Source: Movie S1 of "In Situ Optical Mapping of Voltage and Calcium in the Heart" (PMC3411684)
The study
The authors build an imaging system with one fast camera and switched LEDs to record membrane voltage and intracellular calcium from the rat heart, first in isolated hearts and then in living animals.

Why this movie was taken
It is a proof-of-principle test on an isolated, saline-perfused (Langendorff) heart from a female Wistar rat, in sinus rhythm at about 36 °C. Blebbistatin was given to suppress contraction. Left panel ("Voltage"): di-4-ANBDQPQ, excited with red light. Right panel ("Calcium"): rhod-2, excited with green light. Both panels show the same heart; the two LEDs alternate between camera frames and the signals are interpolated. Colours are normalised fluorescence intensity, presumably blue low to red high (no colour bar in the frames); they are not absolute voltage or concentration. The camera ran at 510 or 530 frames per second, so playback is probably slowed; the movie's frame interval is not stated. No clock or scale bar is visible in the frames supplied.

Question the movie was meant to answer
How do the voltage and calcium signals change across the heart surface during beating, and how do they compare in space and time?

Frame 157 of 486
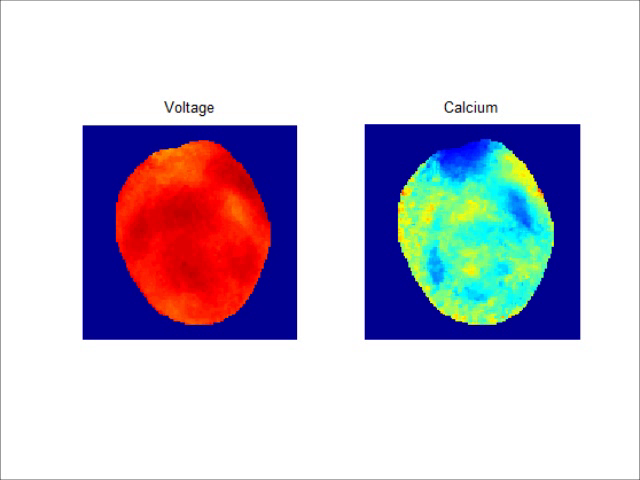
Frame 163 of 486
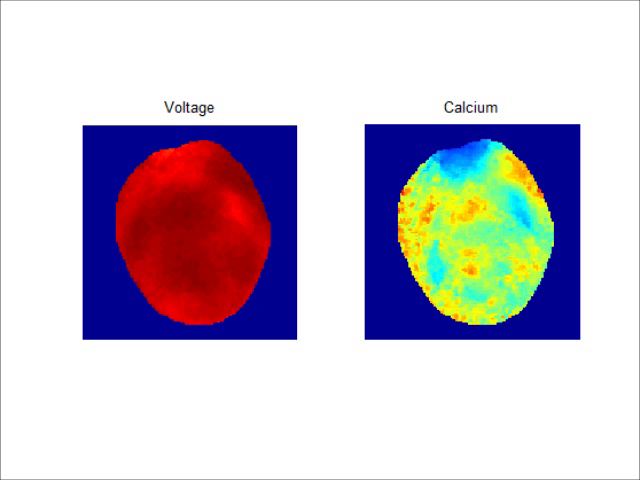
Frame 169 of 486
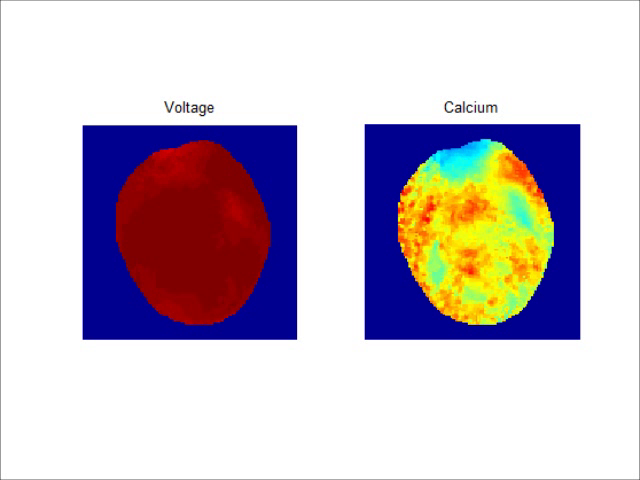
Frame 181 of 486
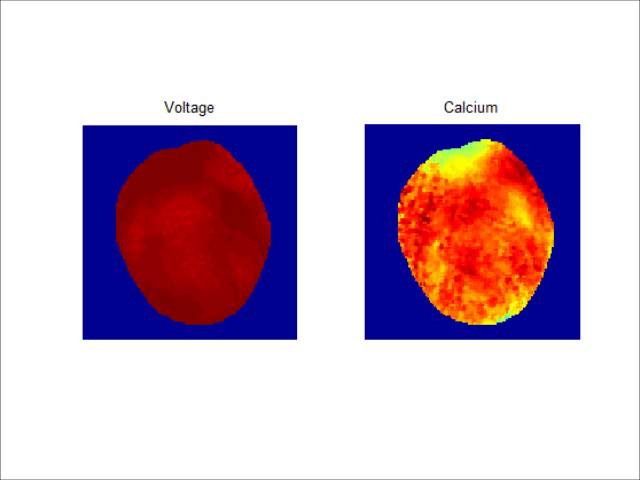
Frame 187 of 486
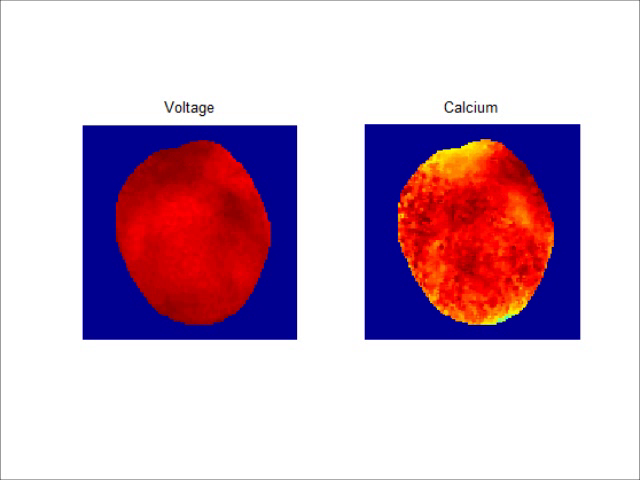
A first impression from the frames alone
The upper end raises calcium much later than its voltage delay predicts; the two dyes may sample different depths. Seen: at 163-169 upper-end voltage is almost complete, while rhod-2 there is only about a quarter to a third up and the centre is well past half. It catches up by 199-211. Established: basal and outflow muscle often activates late, and red light penetrates heart wall more deeply than green. Inference: the red-excited voltage signal may weight deeper muscle that fires earlier, while green-excited rhod-2 reports the late superficial layer. The extra lag would then show activation spreading through the wall. Slower local L-type/ryanodine coupling is the rival explanation. The region's lower diastolic level adds to the lag but seems too small to explain it all.

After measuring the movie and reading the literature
Calcium lags slightly more at heart's upper end
In one beat of one rat heart, the calcium rise at the top of the heart follows the electrical signal about 2 ms later than elsewhere, but about half or more of that fits a heart-wide tendency for late regions to be later still in calcium, and a longer delay at the base has been reported before.

No test of cause is possible here: this is one beat of one heart, with no pacing, no depth-matched dyes and no second movie of the region.

The last ventricular muscle to fire is often near the base and outflow tract; a sheep study reports late outflow-tract epicardium. The upper end here, which I take to be base or outflow from the stem above it in Fig 2A, is late in voltage and later still in calcium.

The first reader's picture is right. At frame 163 the upper end has 0.90 of its voltage but 0.30 of its calcium; the centre has 0.97 and 0.55. The upper end catches up by 199-211. After correcting diastolic level, the half-rise lag is 10.1 ms there and 8.1 ms elsewhere, stable over four baselines. Without correction the excess would be 2.9 ms, so the low level matters by about 1 ms. The remaining 2 ms is smaller than the 3.92 ms between true samples of either dye.

'Much later than its voltage delay predicts' is too strong. It assumes that calcium is delayed one-for-one with voltage. By half-rise timing, each extra millisecond of voltage delay elsewhere goes with 1.6-2.2 ms of calcium delay. On the steeper line the upper end has no excess; on the shallower one, 1.0 ms. Against regions firing about as late it has 1.2-1.4 ms. One result goes against this heart-wide relation: maximum-slope timing gives 1.11 with weak correlation.

Why might calcium timing be more spread? Near-infrared voltage light comes from a deep, wide volume (about 2.1 mm depth constant in rabbit with a related dye), so late muscle is averaged with earlier neighbours. Blurring the calcium movie by 0.6-0.9 mm reproduces the heart-wide slope but leaves 1.5-1.8 ms at the upper end. Movie S5 lacks the steep half-rise slope, as modest blur would predict for a wave crossing the field, but it is noisy. Depth sampling could supply the remainder; nothing here measures depth.

The main rival is physiological. A rat study exciting both dyes with one light also found a longer delay at the base, described as known. That weakens the need for a red/green depth difference. Slow release is disfavoured, since the upper-end calcium rise is not slower (15.3 against 16.4 ms); a pure delay is not excluded.

The paper plots the pattern in Fig 2B without comment. Verdict: a small effect of a known kind, seen once; the depth explanation is possible and unproved.

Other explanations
1. Real base-apex difference in excitation-contraction delay (about 35%). FOR: a paced rat-heart study using ONE excitation wavelength for both dyes reports a longer base delay (PMC6876868), so unequal excitation depth is not required; the local 1.2-1.4 ms excess over equally late regions fits. AGAINST: slowed release should give a slower rise, but it is slightly faster, and the regression excess falls from 1.27 ms at 20% to 0.78 ms at 70%. A pure delay without slowing survives. 2. Measurement or processing effect (about 25%). FOR: one beat; excess below the 3.92 ms sampling; the upper rim lags more (10.5) than the interior (9.8). AGAINST: the rim elsewhere has a short lag (7.7), the upper interior still exceeds 8.1, and the interleaving offset is the same at every pixel. 3. Low diastolic level: explains about 1 ms of the uncorrected 2.9 ms excess, not the remaining 1.9. 4. Atrial light in the voltage channel: no early deflection beyond about 0.01, so unlikely.

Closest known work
Nearest: PMC6876868 (opened by keyword passages): paced rat heart, both dyes with one excitation light; V-Ca delay shorter at apex than base, called previously described, citing Choi & Salama 2000 (not opened). Same: species and direction. Left as new: sinus rhythm, red/green excitation, and comparison with equally late regions, in one beat. PMC4400155 (passages): a related near-infrared dye in rabbit, depth constant about 2.1 mm, depth and lateral-scatter parts of the upstroke separated; no calcium. PMC12259691 (passages): outflow-tract epicardium activates later than the free walls in paced sheep hearts. PMC11649530 (passages): regional V-Ca latency in mouse, LV against RV; no dye-depth test in the passages read. PMC8874316 (passages): single-camera V/Ca mapping; no depth-mismatch discussion found with my search words.

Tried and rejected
Low diastolic calcium as full cause (four baseline windows and a baseline-free measure: about 2 ms remains). Slow release kinetics (rise not slower). Pure lateral blur as full cause (blur scan). General processing stretch of calcium delays: half-rise slope in S5 not above about 1, but a different, noisy in vivo heart, and maximum-slope timing there is inconclusive, so only weakly disfavoured. Upstroke-shape depth marker: uninformative after filtering. My first upper-end region overlapped the background (maximum V 0.69) and was redrawn inside the mask.

